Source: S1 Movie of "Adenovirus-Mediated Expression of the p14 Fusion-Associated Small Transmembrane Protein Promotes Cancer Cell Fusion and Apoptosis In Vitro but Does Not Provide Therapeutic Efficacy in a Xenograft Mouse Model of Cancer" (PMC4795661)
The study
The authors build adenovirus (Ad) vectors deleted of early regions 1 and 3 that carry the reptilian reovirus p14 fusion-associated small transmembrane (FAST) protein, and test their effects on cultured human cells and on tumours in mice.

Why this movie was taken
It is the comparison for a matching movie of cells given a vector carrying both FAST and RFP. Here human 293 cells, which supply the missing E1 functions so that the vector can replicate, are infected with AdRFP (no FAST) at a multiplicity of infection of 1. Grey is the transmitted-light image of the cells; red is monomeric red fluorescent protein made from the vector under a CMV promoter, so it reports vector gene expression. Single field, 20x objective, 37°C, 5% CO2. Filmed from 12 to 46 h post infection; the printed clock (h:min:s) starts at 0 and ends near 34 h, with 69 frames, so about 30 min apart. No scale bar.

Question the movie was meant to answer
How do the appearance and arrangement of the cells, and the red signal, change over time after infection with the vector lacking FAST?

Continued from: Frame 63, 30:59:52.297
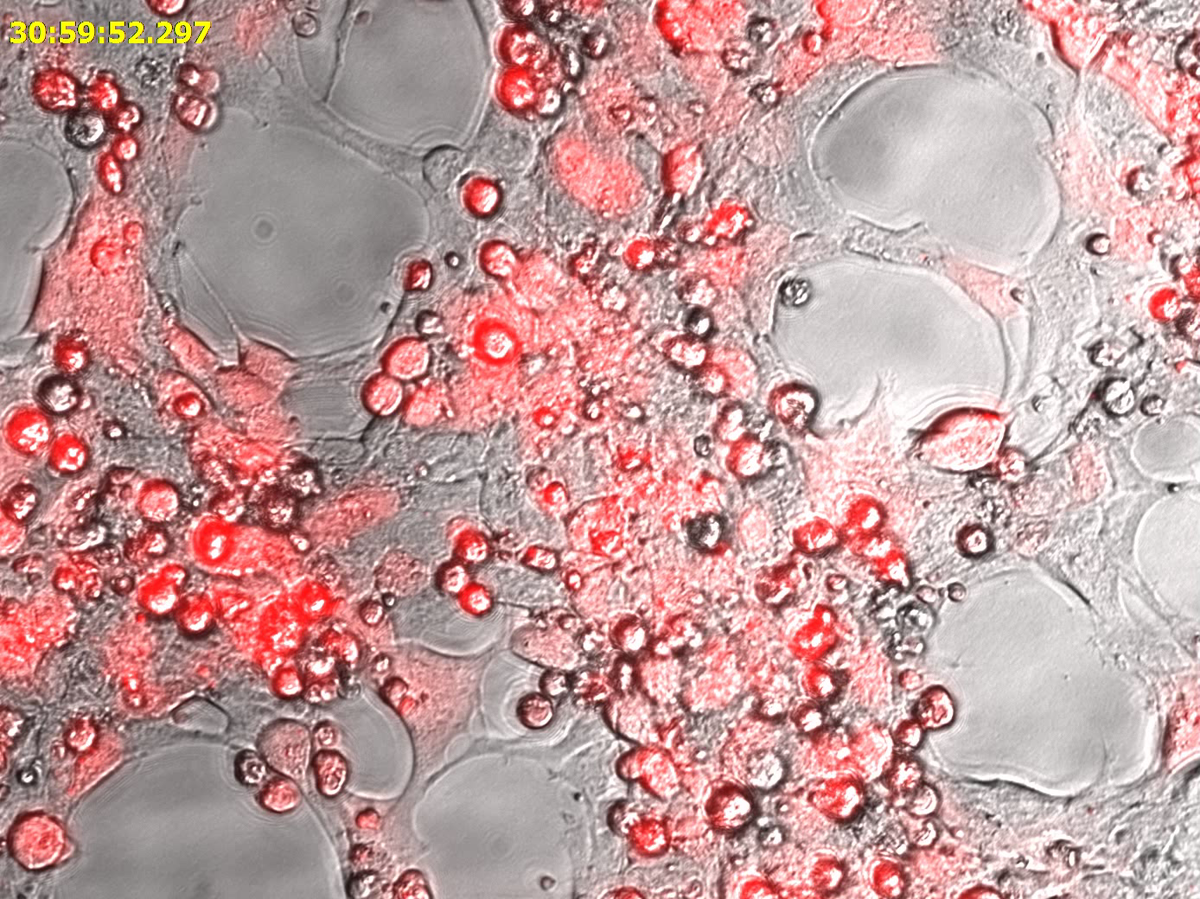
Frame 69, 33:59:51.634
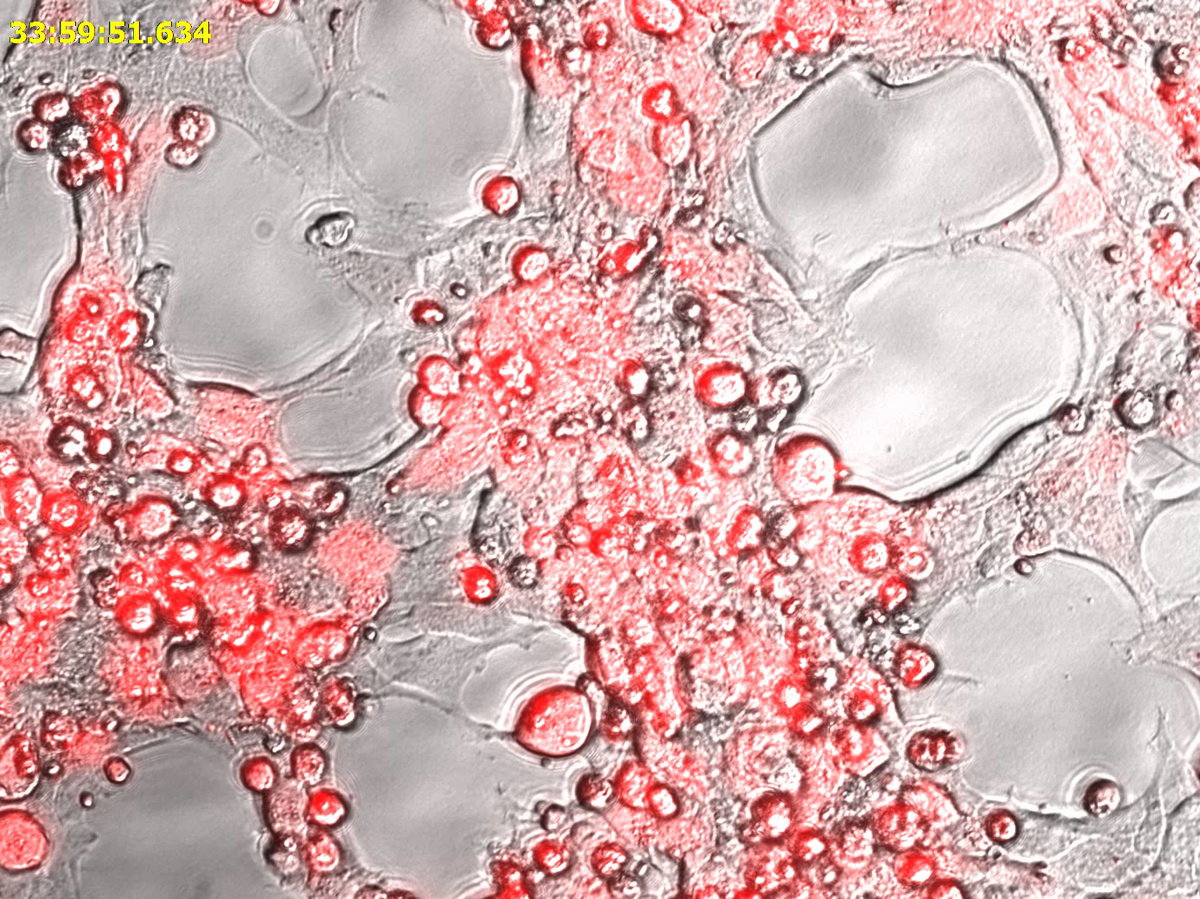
By 46 h after infection, the culture has become a connected but heavily perforated network of mainly RFP-positive, dying cells, with openings over roughly a fifth to a quarter of the field, and adhesion continues to fail cell by cell. The clearest case lies low in the sheet: a flat positive cell spanning the gap between several openings narrows to a strap by 33 h on the clock, becomes a teardrop by 33.5 h and is a smooth sphere at 34 h. Such abrupt rounding suggests that its last anchors gave way under actomyosin tension. The broad flat positive strip between the left-hand openings contracts to a scalloped outline from about 32 h, with rounded positive bodies crowding on it.

Some edges remain active: a thin RFP-negative border extends over part of the upper-left opening, so survivors can still spread there.

Two rounded positive cells touching on a rim stay distinct for all 3 h, and the crowded lower-left mass keeps its separate outlines. The new sphere is about 1.7 times as wide as the compact round bodies nearby; it may be a freshly rounded, swollen cell, but without a nuclear marker a fusion of few cells cannot be excluded. Overall the vector without FAST produces rising RFP and asynchronous cytopathic effect, without an evident large syncytium.

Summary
293 cells supply E1 functions, so AdRFP can replicate its genome, multiply CMV-RFP templates and enter a late phase that damages its host. At clock 0 (12 h after infection) the cells form a nearly confluent, RFP-negative sheet. RFP appears at about 1.5 h on the clock and rises steeply by 9 h, with onset staggered from cell to cell, probably because vector dose and entry time vary. RFP-negative cells still divide and refill gaps in these first hours. From about 7 h, positive cells begin rounding and some fragment, consistent with cytopathic effect. By 18 h many are round or broken up, but the sheet remains largely continuous. After about 24 h, scattered cell loss becomes tissue-scale retraction: adhesion probably fails while residual actomyosin tension draws the remaining cells into a perforated network. By 34 h (46 h after infection), smooth-rimmed openings cover roughly a fifth to a quarter of the field, between crowded, strongly RFP-positive cells that still form one connected layer. Second-round infection may contribute late, but the movie cannot distinguish it from slow first-round expression; in A549 cells, adenovirus lacking the E3 death protein reached the medium only by 96 h (PMC8657697), which favours the first round.

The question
The movie answers the descriptive question clearly. RFP is absent at 0 h, patchy at 9 h (roughly 9% of the field), present in many cells at 18 h (about a third of the field) and widespread at 26.5–34 h. Single-frame steps up at 22 h and down at 30.5 h are probably imaging changes, so brightness cannot be compared across them. Cells change from a flat sheet (0 h) to mixed flat and rounded cells (9–18 h), then to a network around openings (26.5–34 h). Rounded cells cluster but mostly keep separate outlines, and no evident large syncytium forms. In the matching movie with FAST, by contrast, RFP-positive areas lose their internal boundaries and by 34 h draw up into a few smooth masses, the largest about four times as wide as the largest single sphere here. On small fusions the answer is only partial: without membrane or nuclear markers, they could be missed in the crowded centre. Each condition is one field, and separating vector effects from culture stress requires uninfected cells.

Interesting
First, some positive cells bleb and fragment within an hour or less (8–8.5 h, 20.5–21.5 h), although 293 cells carry E1B, whose 19K product is anti-apoptotic. Virus-induced death may bypass that block. Other work has argued that adenovirus lysis is necroptosis-like because blebbing was lacking (PMC8657697), which makes these blebs notable. The breakup is clear, but its mechanism is uncertain; caspase reporters, caspase inhibition and membrane-integrity dyes would test it.

Second, positive cells often lie in adjoining patches. This could reflect division of infected cells, local differences in vector dose or, later, short-range spread. Patchiness is clear, its cause is not. Lineage tracking, mixed vectors carrying different reporters, and neutralising antibody added after entry would separate these.

Third, openings widen with smooth, arched rims after 24 h, suggesting that contractility outlasts adhesion. The sheet in the FAST movie also retracts, from about 20 h, so retraction by itself is not a sign of fusion. I am moderately confident in the tension explanation, though crowding or culture stress could contribute. Mild myosin or ROCK inhibition, traction-force imaging, adhesion staining and a mock-infected movie would test this. If tension drives retraction, inhibition should slow opening without reducing RFP.

